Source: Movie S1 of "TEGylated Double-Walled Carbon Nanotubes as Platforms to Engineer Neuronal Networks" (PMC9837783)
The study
The authors make porous, electrically conductive, polymer-free 3D scaffolds from double-walled carbon nanotubes (DWCNTs), either pristine or chemically cross-linked (X-DWCNTs), and test how networks of neurons and glia from neonatal rat hippocampus grow and signal on them.

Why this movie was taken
It shows the pristine DWCNT scaffold, the comparison condition for the cross-linked one. Dissociated hippocampal cells (rats aged P2–P4), 8–10 days in culture, are loaded with Oregon Green 488 BAPTA-1 AM, a dye that gets brighter when cytoplasmic calcium rises; it is shown here in grey. Neurons and glia can both take up the dye. Single panel, wide-field fluorescence, 20× water-immersion objective, room temperature, perfused saline; the text cites the movie for spontaneous activity, and no drug is mentioned for it. The field is about 410 × 410 µm. Images were acquired every 150 ms, but the interval between movie frames is not stated, and there is no clock or scale bar.

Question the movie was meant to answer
What spontaneous calcium activity, if any, do cells on pristine DWCNTs show, how often, and how is it related between cells in the field?

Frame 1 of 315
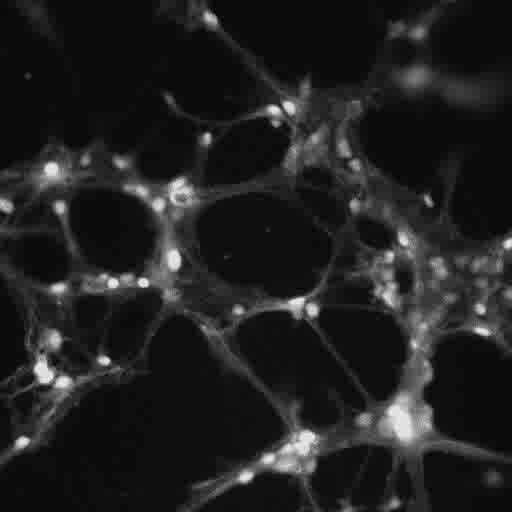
Neurons and glia from neonatal rat hippocampus have rebuilt themselves into a net on the pristine nanotube scaffold. Somata about 10 µm across sit singly or in clumps along shared cables of processes, which surround cell-free gaps up to roughly 100 µm wide. Thin, straight neurites cross some gaps, probably under tension, and blurred cells out of focus fit a support with depth. Shape alone does not securely separate neurons from glia here.

In such cultures, an action potential opens voltage-gated calcium channels, so a spike or burst raises somatic calcium quickly, and pumps and exchangers clear it over about a second or longer. Glutamatergic synapses can recruit many neurons into one shared burst, while GABAergic cells shape it. Glia usually show slower rises, released from internal stores. The movie asks which of these patterns arises without a drug, and whether cells rise together or independently.

For now the network is assembled and dye-loaded, with esterases having trapped Oregon Green BAPTA-1 in somata and cables. The brightest somata are not necessarily active: dye load, stacked cells or chronically high calcium in a stressed cell would look the same. This frame is the baseline; only a change within a cell will reveal signalling.

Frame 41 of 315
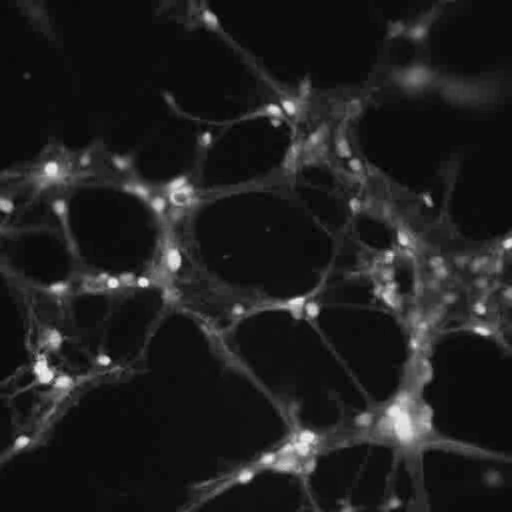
A few cells are already signalling, each on its own, while most of the network rests. A round soma in the band between the upper cell cluster and the dense cell sheet gives the clearest rise: its Oregon Green BAPTA-1 signal climbs by nearly 30% from about frame 25, stays high for several frames, and is back at baseline before the end. If each frame is 150 ms, that is about 2 s in all, which fits a neuron firing a short burst, with calcium entering through voltage-gated channels and then cleared.

The oval cell on the cable between two gaps is probably active too. The cable beside it brightens around frames 12 and 30, and its flank joins the second rise. The bright soma itself changes little, perhaps because its signal is close to its ceiling.

The cable from the nearby junction to the lower clump also brightens briefly, most clearly near frame 18, while the clump stays level. That could be calcium entry within processes.

No shared burst appears. At 150 ms per frame this covers only about 6 s, and hippocampal cultures of this age on 3D graphene foam averaged about 33 s between large calcium events (PMC4939604), so an ordinary pause could explain its absence.

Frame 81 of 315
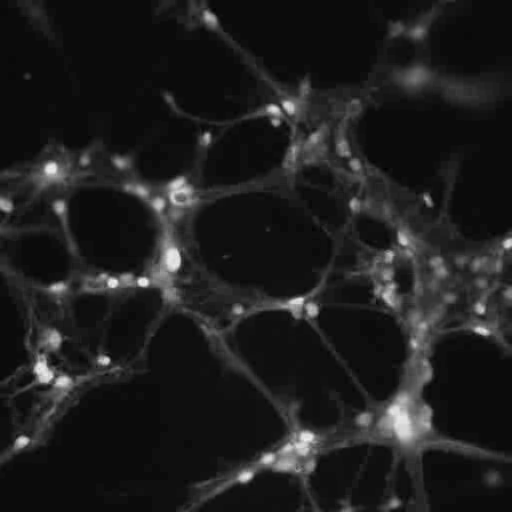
The oval cell and the cable around it are signalling repeatedly. Oregon Green BAPTA-1 rises most around frames 46 and 80, up to about a third on the cell's flank, with a weaker rise near frame 63. Together with the earlier rises near frames 12 and 30, they come about every 17 frames, or 2.5 s if each frame is 150 ms. That rhythm favours spike bursts from intrinsic pacemaking or regular synaptic drive over typically slower glial store release. The soma appears larger at each rise, most likely because a nearly saturated soma spreads more light and its processes brighten, not because it swells.

The junction just below it brightens at frames 46 and 80, and again near frame 55 when the soma barely changes, so another cell or process there may act partly by itself.

Other cells join separately. An elongated cell on the lower flank of the upper cluster flickers up twice near frames 47 and 52, and the spindle-shaped soma on the edge of the dense cell sheet rises by about 20% near frame 66, recovering within about ten frames. The brightest neighbouring somata change little and the distant clumps do not brighten together, so these are local events and not a network burst.

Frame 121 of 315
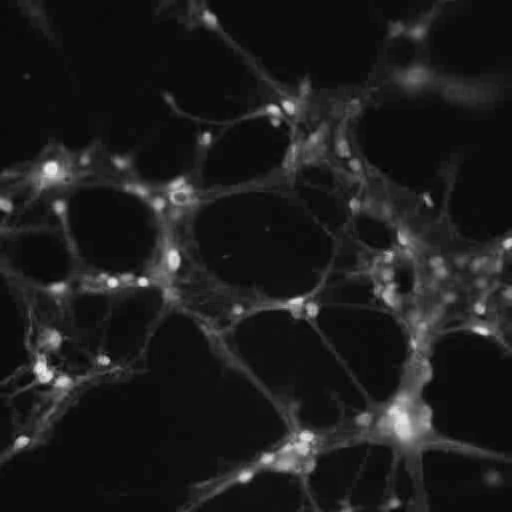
Several cells now fire repeatedly around the round gap as the oval cell's rises weaken. The elongated soma at the far end of the short cable below that gap brightens by 20–30% around frames 92 and 111, each time for about ten frames, or 1.5 s if each frame is 150 ms, which fits short bursts in a neuron. The paler cable segment next to it, about 25 µm away, rises with it both times and also once alone near frame 83. Shared drive is likely, although stray light adds to the match.

The round soma with radiating processes pulses near frames 95, 109 and 120, with a glow that reaches its processes. It returns close to baseline between the last two, so this is repeated activity and not one slow glial wave, although its identity stays open.

The oval cell still lifts near frames 97 and 115, close to its earlier spacing, but by less than 10%. Either fewer spikes or weaker input could explain this.

The spindle-shaped soma and the upper-cluster cell are active as well. Some of these rises overlap, as happens readily when many cells fire often, but most somata stay level and no network-wide burst forms.

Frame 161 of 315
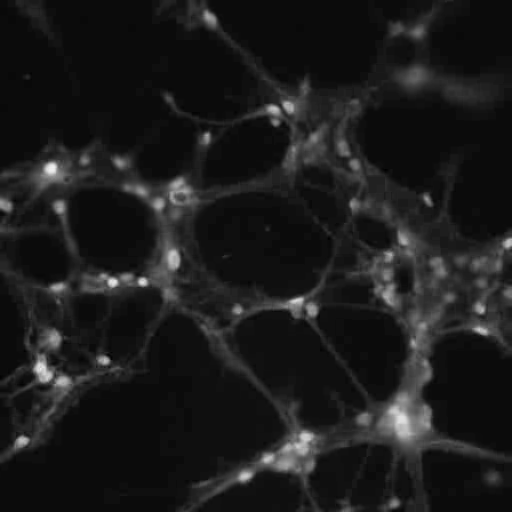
The elongated soma below the round gap gives its strongest rise yet. Its signal climbs by over 40% within about seven frames, holds, and is back to baseline by about frame 137. If each frame is 150 ms, that is about 1 s up and 2.5 s in all, which fits a neuronal burst, and it follows the cell's two previous rises by similar steps of 17–19 frames. The adjoining cable segment rises with it, but the brightest round somata farther along the cable stay level, so the signal does not visibly travel on to the oval cell, which lifts only weakly near frame 130.

Across the field, the uppermost soma of the lower clump rises by about 10% from frame 142 and the spindle-shaped soma on the sheet's edge by about 30% from frame 147. They overlap and have both largely recovered by the end. They lie about 160 µm apart, so a shared input is possible, but chance could also do this.

The round soma with radiating processes falls back, then pulses again weakly near frames 148 and 158. Slow dimming common to the whole field is probably bleaching, so a falling baseline alone does not mean calcium is still being cleared.

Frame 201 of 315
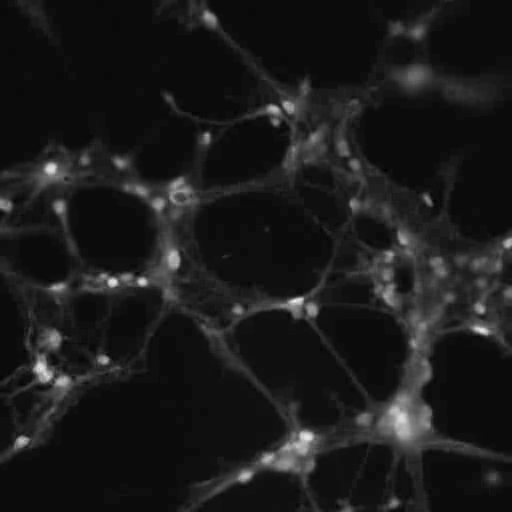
The oval cell rises again, by about 15% near frame 166 with a smaller lift near frame 176, then falls quiet. The first comes about 35 frames after its last weak rise, roughly twice its earlier 17-frame spacing, so its rhythm has become less regular, with a cycle perhaps skipped or hidden.

Activity then appears at several distant sites. Near frame 190 the elongated soma below the round gap and a bright soma in the side cluster about 75 µm from it rise together, by roughly 30% and 25%. The side-cluster cell is newly active. From about frame 197 the spindle-shaped soma on the sheet's edge, the uppermost soma of the lower clump and the triangular soma where cables meet start to rise within a frame or two of each other, or about 0.3 s if each frame is 150 ms.

The spindle-shaped soma and the clump's uppermost soma also overlapped in their previous rise, which strengthens the case for shared input to that pair. Their distance of about 160 µm fits a synaptic route better than light spread. With this many active cells, though, some coincidences are expected, and most somata stay level, so this is a small group of cells and not a network-wide burst.

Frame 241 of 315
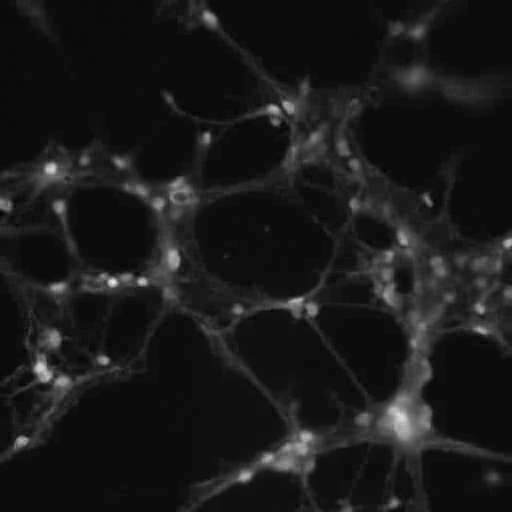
The three cells that had just risen together now recover: the spindle-shaped soma, the uppermost soma of the lower clump and the triangular soma where cables meet all return close to baseline by about frame 212, about 1.5 s if each frame is 150 ms. Such declines fit pumps and exchangers clearing calcium after short bursts, and prolonged glial store release fits less well.

The triangular soma then rises again alone among them, by about 20% from frame 214 to a peak near 220, and fades by about frame 236. The soma just beneath it brightens faintly in step, probably from stray light, while the rounded soma beside it stays level.

The elongated soma below the round gap gives another large rise, held from about frame 205 to 219. A soma in the side cluster, the round soma above the dense sheet and the clump's uppermost soma follow with smaller ones. The soma beside the small gap in the sheet rises sharply, by about 30%, near frame 229.

These events are staggered over the interval. The oval cell shows no new rise, so it has dropped out while others have become active. Activity therefore shifts between cells without a shared burst.

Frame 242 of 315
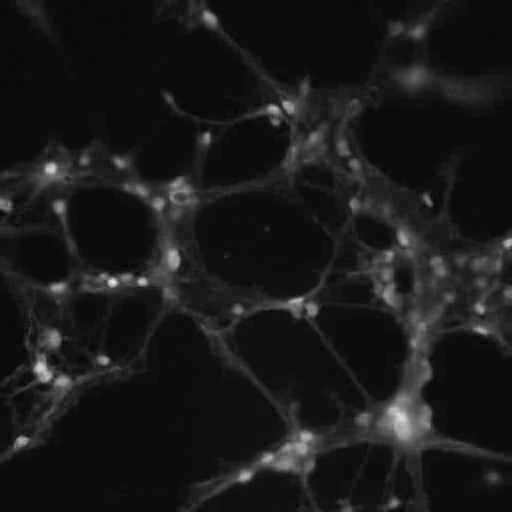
The network stays quiet across this single frame step: no soma, clump or cable shows a change in Oregon Green BAPTA-1 signal beyond flicker. If each frame is 150 ms, the step is long enough to catch the start of a strong burst, because voltage-gated channels can raise somatic calcium within that time. None clearly begins here, either in one cell or across the network. The step is too short to judge slow clearance, which took many frames in the cells that fired earlier, or a gradual glial rise.

The triangular soma where cables meet holds the level it reached after its last rise, so it has recovered. A soma on the upper edge of the large lower clump remains slightly raised, having brightened by about 12% over the last few frames. The oval cell, the spindle-shaped soma and the uppermost soma of the neighbouring clump hold steady. This adds almost nothing about coupling between cells, and the picture of repeated, mostly staggered activity stands.

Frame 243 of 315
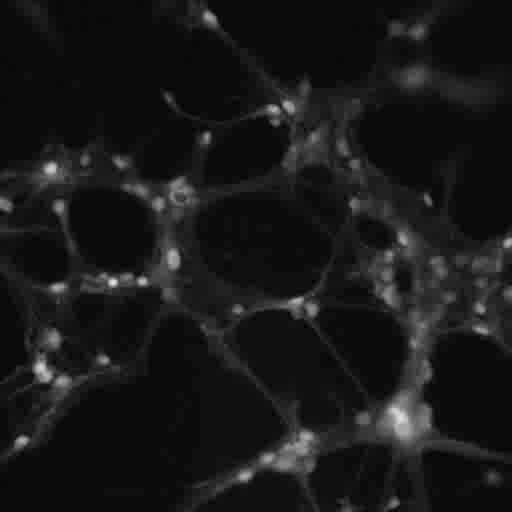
No calcium event can be read with confidence from this one-frame step. The oval cell, the round soma with radiating processes and the large lower clump keep nearly the same Oregon Green BAPTA-1 signal, so neither a strong single-cell burst nor a shared one appears to be starting.

The thinnest neurites, including those crossing the large central gap, become faint or blocky all at once, while the somata they join stay bright. This is probably a video-compression step, not biology. Neurites would not retract across the whole field in about 150 ms, if that is the frame interval, and the calcium declines seen earlier took many frames and were confined to individual cells. Faint signals in processes therefore cannot be compared across this step, and changes of a few per cent in a soma deserve caution too. Most somata appear about 3% dimmer and a few slightly brighter, but none as much as in the clear rises before. The picture of repeated, mostly staggered activity is unchanged.

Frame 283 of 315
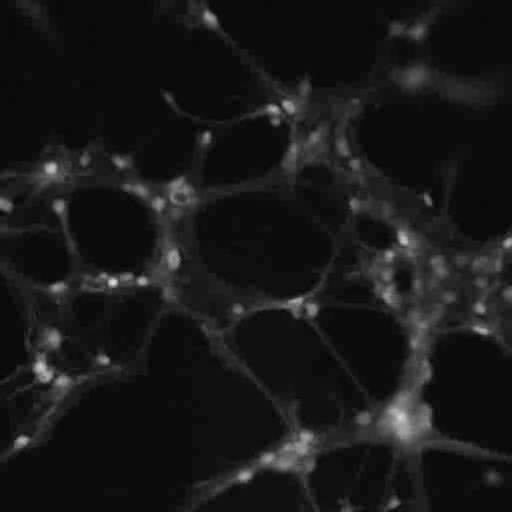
The triangular soma where the cables meet gives its strongest calcium rise yet. Its Oregon Green BAPTA-1 signal climbs by over 25% within about seven frames, stays high for roughly as long again, then falls by about frame 265. If each frame is 150 ms, that is about 1 s up and 3 s in all, which fits a neuron firing a burst. It follows this cell's previous peak by about 33 frames. The soma beneath it brightens faintly in step, probably from stray light, while the rounded soma beside it holds level, so no clear response passes to that neighbour.

The dense cell sheet then becomes the busiest region. The soma beside its small gap rises by about 20% near frame 259 and by about 40% near frame 282, and the spindle-shaped soma pulses near frame 268. A soma on the rim of the sheet's other gap rises briefly at frame 276. Its onset and that of the small-gap soma, about 50 µm away, fall within about three frames, so shared local input is possible but not shown.

The core of the large lower clump dims at a rate close to the field's, most likely bleaching. The oval cell stays quiet, and no network-wide burst appears.

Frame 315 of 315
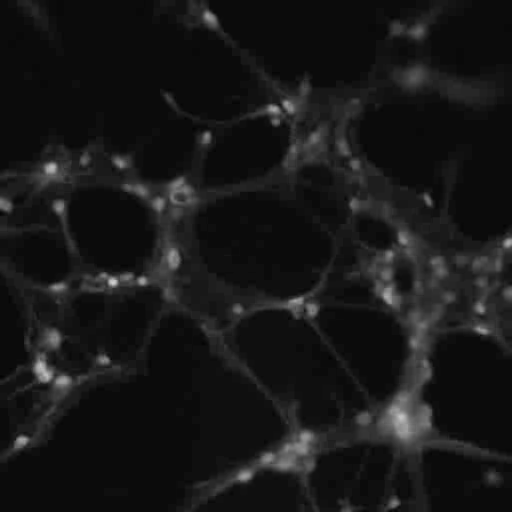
The soma beside the small gap in the dense cell sheet recovers, then signals again. Its Oregon Green BAPTA-1 signal falls back by about frame 290, which fits calcium clearance after a short neuronal burst, and rises by about 25% between roughly frames 300 and 310. The spindle-shaped soma at the sheet's edge also pulses by about 20% near frame 295, close in time to the upper-cluster cell, and the uppermost soma of the lower clump lifts near frame 304.

In the last ten frames a soma on the rim of the sheet's other gap brightens by about 20%. At the very end two touching somata of the side cluster begin to rise together, at the opposite side of the field. Their recovery is unseen. The triangular soma and oval cell show no new rise, and the elongated soma only weak ones.

Across the movie, the pristine scaffold supports sparse but recurrent spontaneous calcium activity. Roughly 20 of about 80 resolvable sites rise, most of them more than once, mostly out of step and with no network-wide burst. A recording this short cannot exclude rarer shared bursts, and without a cell marker or spike blocker, neuronal origin remains likely rather than proven.

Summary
Hippocampal neurons and glia form a net of somata and cables on the pristine nanotube scaffold. In a neuron, spikes open voltage-gated calcium channels, Oregon Green BAPTA-1 brightens quickly, and pumps and exchangers then restore low calcium. If each frame is 150 ms, the movie lasts about 47 s.

Activity is present from the start. The oval cell and its cable rise about every 17 frames (2.5 s) between frames 12 and 130, again near frames 166 and 176, then fall quiet. The elongated soma below the round gap rises strongly near frames 92, 111, 128, 190 and 212, and the round soma with radiating processes pulses mainly between frames 95 and 160. The spindle-shaped soma is active at intervals from frame 66 to 295. The triangular soma rises near frames 203, 220 and 253. The soma beside the small gap in the dense sheet is most active from frame 229 to the end. The whole field dims steadily, probably by bleaching.

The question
The movie answers partly. It shows recurrent spontaneous calcium activity on pristine DWCNTs: roughly 20 of about 80 resolvable somata and cable sites show rises of 10% or more, about 60 events in all, and most active sites rise more than once. Most rises last about 0.6–2 s at half height if each frame is 150 ms. No network-wide burst appears, and the largest coincidence, about five sites within five frames near frame 276, is no more than chance would give. Some pairs may share input, above all the spindle-shaped soma and the uppermost soma of the lower clump, which overlap near frames 150 and 202.

True rates remain uncertain because the frame interval is unstated and single spikes may be hidden. The recording is also short: on 3D graphene foam, hippocampal cultures of this age averaged about 33 s between large calcium events (PMC4939604), so a shared burst could be missed. Coupling and neuronal identity are untested, and one field cannot represent the scaffold.

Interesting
1. The oval cell and its cable pulse about every 17 frames for some 120 frames, weaken, then stop. This could be intrinsic pacemaking or rhythmic synaptic drive, and light damage could explain the stop. Confidence in the rhythm is moderate, since its last rises are small; in cause, low. Blocking glutamate and GABA receptors would separate pacemaking from drive.

2. The triangular soma's repeated rises do not visibly recruit the rounded soma beside it, while the soma beneath it follows faintly, probably from stray light. Coupling to the first may be weak, or its responses below threshold. Confidence is moderate that no large response occurred there. Paired patch recordings or dye filling would test coupling.

3. A ring-shaped profile at a cable junction keeps a dye-poor core throughout (frames 1–315). It could be a vacuolated, stressed cell, or cells wrapped around an opaque nanotube fragment. Confidence in either is low. Confocal stacks with nuclear and viability dyes, plus Raman mapping, would decide.

